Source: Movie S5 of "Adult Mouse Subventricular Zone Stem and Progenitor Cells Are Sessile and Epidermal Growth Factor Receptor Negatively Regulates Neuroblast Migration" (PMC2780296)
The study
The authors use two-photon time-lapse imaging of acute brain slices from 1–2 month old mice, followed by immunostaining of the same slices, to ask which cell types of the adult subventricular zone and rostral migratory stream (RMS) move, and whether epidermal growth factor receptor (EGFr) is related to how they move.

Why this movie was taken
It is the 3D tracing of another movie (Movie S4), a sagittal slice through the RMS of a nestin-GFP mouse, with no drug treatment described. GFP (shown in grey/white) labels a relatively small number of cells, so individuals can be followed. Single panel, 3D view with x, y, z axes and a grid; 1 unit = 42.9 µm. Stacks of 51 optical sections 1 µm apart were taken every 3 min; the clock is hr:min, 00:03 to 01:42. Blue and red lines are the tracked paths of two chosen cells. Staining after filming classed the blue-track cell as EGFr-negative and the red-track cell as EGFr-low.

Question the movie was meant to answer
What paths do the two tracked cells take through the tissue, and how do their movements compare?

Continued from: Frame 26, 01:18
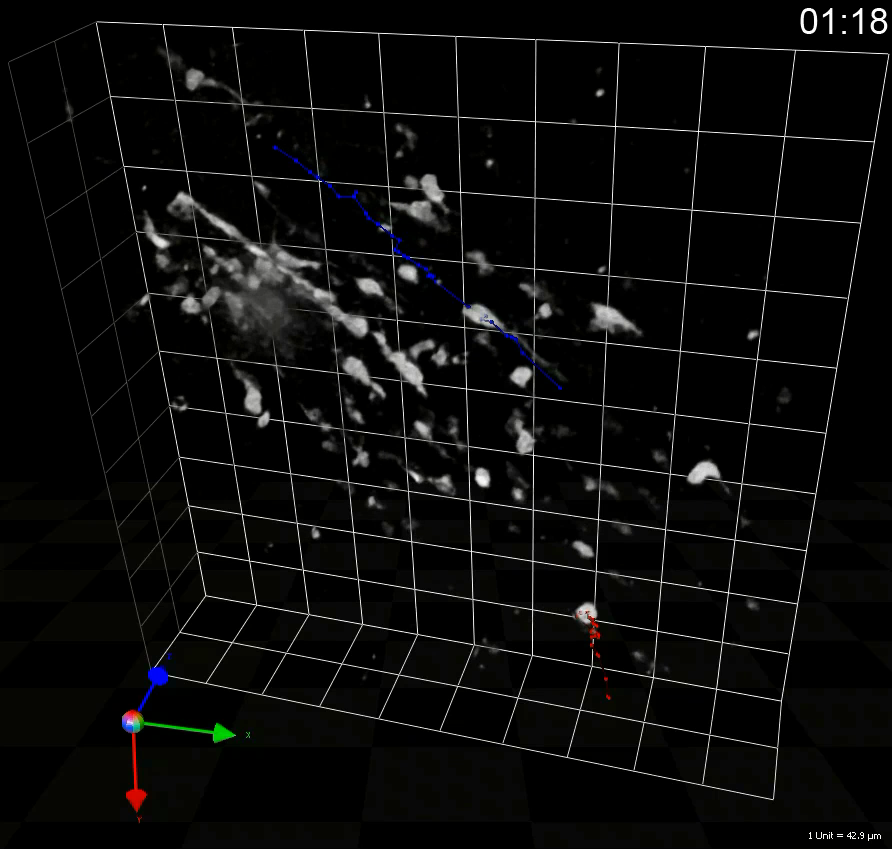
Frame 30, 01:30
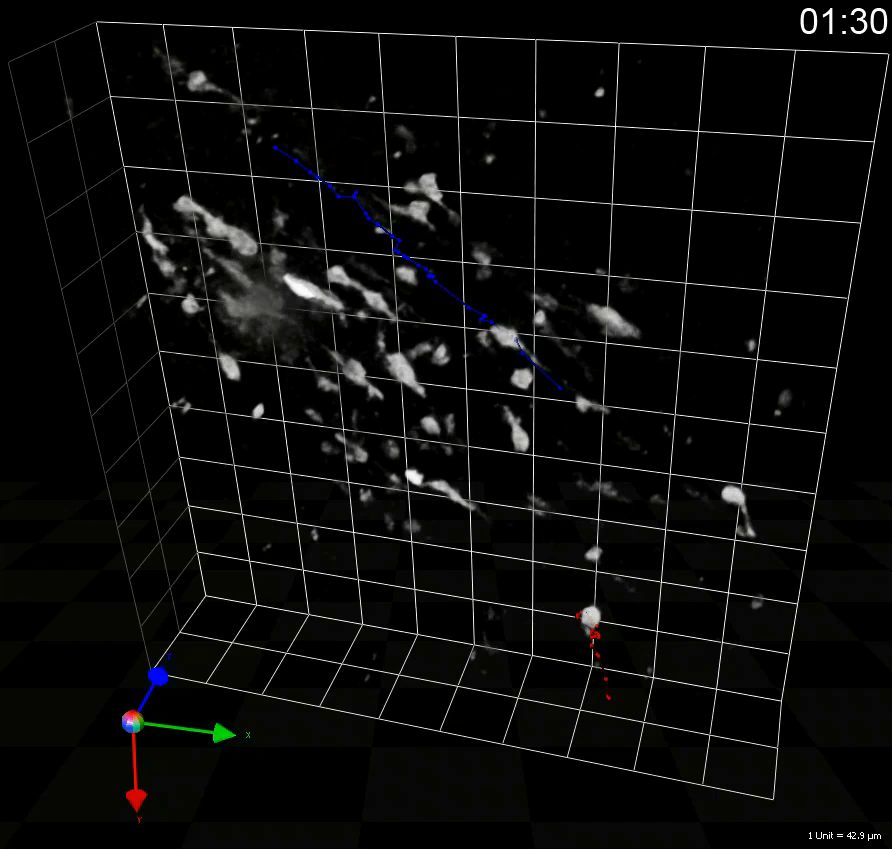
The EGFr-negative cell runs through another pause and step. Its soma barely moves until 01:24, then stretches and advances, covering about 18 µm by 01:30, mostly in the last 3 min. Its process does not pause: a small spindle-shaped swelling at the far end keeps moving down the route while the soma waits. The stretch between them is very faint here but continuous, so the swelling is most likely this cell's growth cone, about 65 µm ahead of the soma. The front thus explores steadily while the nucleus follows in steps. The EGFr-low cell stays round without an extended process, a resting state that leaves it little means of moving.

On the mass, a bright spindle travels about 25 µm along the stream after 01:24, overlapping a club-shaped cell that had been moving the other way. They probably slide past each other, but their identities blur there. Below the mass, the reversed club-shaped cell first thins its process, then its soma jumps about 15 µm within 3 min.

The isolated round cell creeps about 20 µm toward the swollen tip of the process it had already sent out, which then thickens and shortens, so it was capable of migration all along.

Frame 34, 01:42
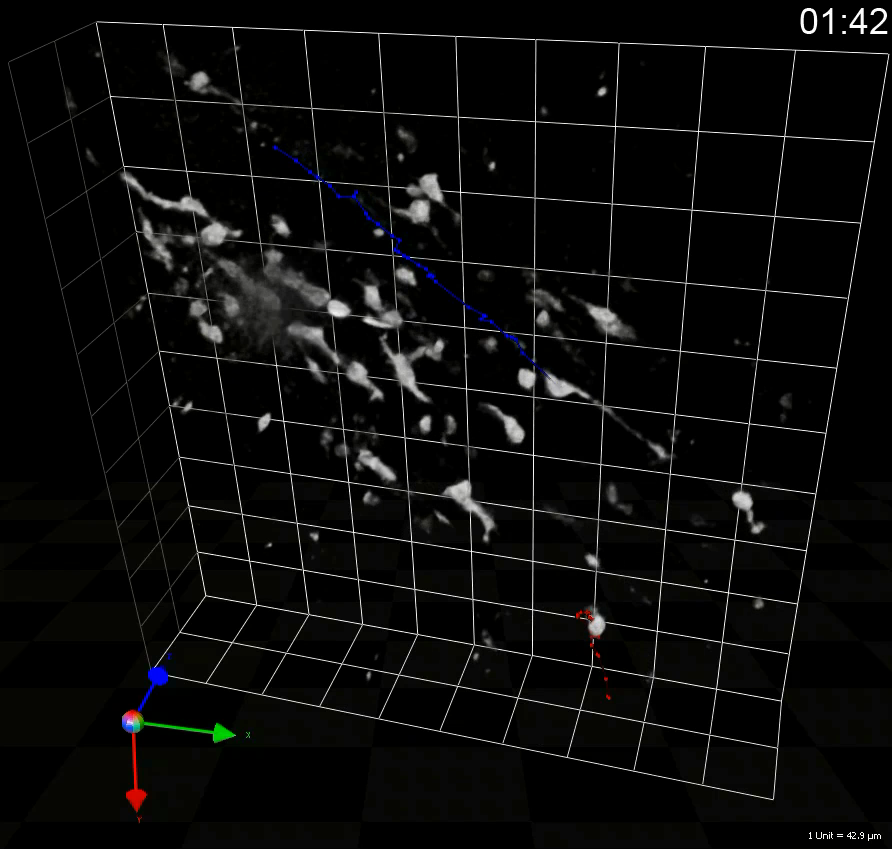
The EGFr-negative cell ends the recording with a clear extension-then-nucleokinesis step. Its soma creeps only about 10 µm until 01:39 while its leading process brightens and lengthens to roughly 90 µm, then jumps roughly 25–30 µm by 01:42, passing a second round cell that hardly moves and has lain near this site throughout. The thin process still runs about 65–70 µm ahead to its growth-cone swelling, so the jump uses up part of the lead the process had gained.

The EGFr-low cell becomes oval and slips about 5 µm back toward its starting tail. At 01:36–01:39 it puts out a short, thin process on that side, which is gone by 01:42, so it may have been testing a reversal. Overall, the EGFr-negative cell made repeated steps along one route, covering about 200 µm, whereas the EGFr-low cell gained only about 50 µm, some 40 µm of it by 00:21, then probed locally. This pair fits a link with EGFr but cannot show that the receptor causes it.

The front pair now lies in line as distinct bodies, with a thin strand trailing upstream, further supporting several cells rather than one stretched body.

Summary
Neuroblast-like nestin-GFP cells move through the RMS by extending a leading process and then bringing the soma forward, a cycle probably driven by actomyosin and microtubules (not visible). The EGFr-negative cell moved quickly at first (00:03–00:12), paused rounded around 00:27, restarted by 00:30, crept from about 00:39 to 01:12, then advanced in steps. Its soma jumped 20–30 µm at 01:12–01:15 and again at 01:39–01:42, while from 01:18 its process ran roughly 60–90 µm ahead to a growth cone that kept advancing between jumps. The EGFr-low cell began as a faint soma behind a thin leading process, jumped about 20 µm at 00:09–00:12 and made most of its advance by 00:21. It then extended and bent its process with little soma movement, was round by 01:18, and drifted slightly back by 01:42. Many neighbours followed the main stream while club-shaped cells moved against it, two probably passing each other beside the diffuse mass (00:36–00:54), and the mass stayed put.

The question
The EGFr-negative cell follows a long, fairly straight path along the stream, about 200 µm net in 99 min (roughly 2 µm/min), with short pauses; net distance is about 0.86 of path length. The EGFr-low cell gains about 50 µm, against the main flow. Until 00:21 the two are alike in distance (about 40–45 µm each) and straightness. After that the ratio of net distance to path is about 0.84 for the EGFr-negative cell and 0.2 for the EGFr-low cell, "directed" against "exploratory" by cut-offs used for RMS neuroblasts over 3 h (PMC4324876). So the contrast lies in persistence and heading rather than peak speed. Frames 00:03, 00:12, 00:45, 01:06 and 01:42 show it. Distances use the movie's grid; the field size stated for the source recording would make all about 30% smaller, without changing the comparison. The movie answers clearly how these two paths differ. It only partly addresses EGFr: there is one cell per class, at different sites, typed after filming, so it shows an association without testing cause.

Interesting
1. Club-shaped cells move against the stream toward the mass (00:03–00:54), soma following process, and one probably slides past a stream cell. Guidance may be local rather than uniform, or slicing may have disturbed it. The direction is fairly certain, the cause unknown. Test: map many cells' directions relative to slice orientation, with and without Slit or chemoattractant blockade.

2. The EGFr-low cell jumps normally at 00:12, yet its long, swollen-tipped process at 01:06 is followed by only 10–15 µm of soma movement before the process is lost. Extension and nucleokinesis may be coupled at some times and not others. Fairly sure of the events, unsure of the reason. Test: image centrosome and myosin in single labelled cells, with EGFr inhibition or ligand.

3. Round cells keep their places along the EGFr-negative cell's route as it passes (00:03, 01:06, 01:42), while the isolated round cell sends out a process by 01:18 and then creeps after it by 01:30. Some may be resting neuroblasts, others progenitors or glia. Moderately sure, since depth overlap complicates identity. Test: film longer, then stain for doublecortin, GFAP and Ki67.

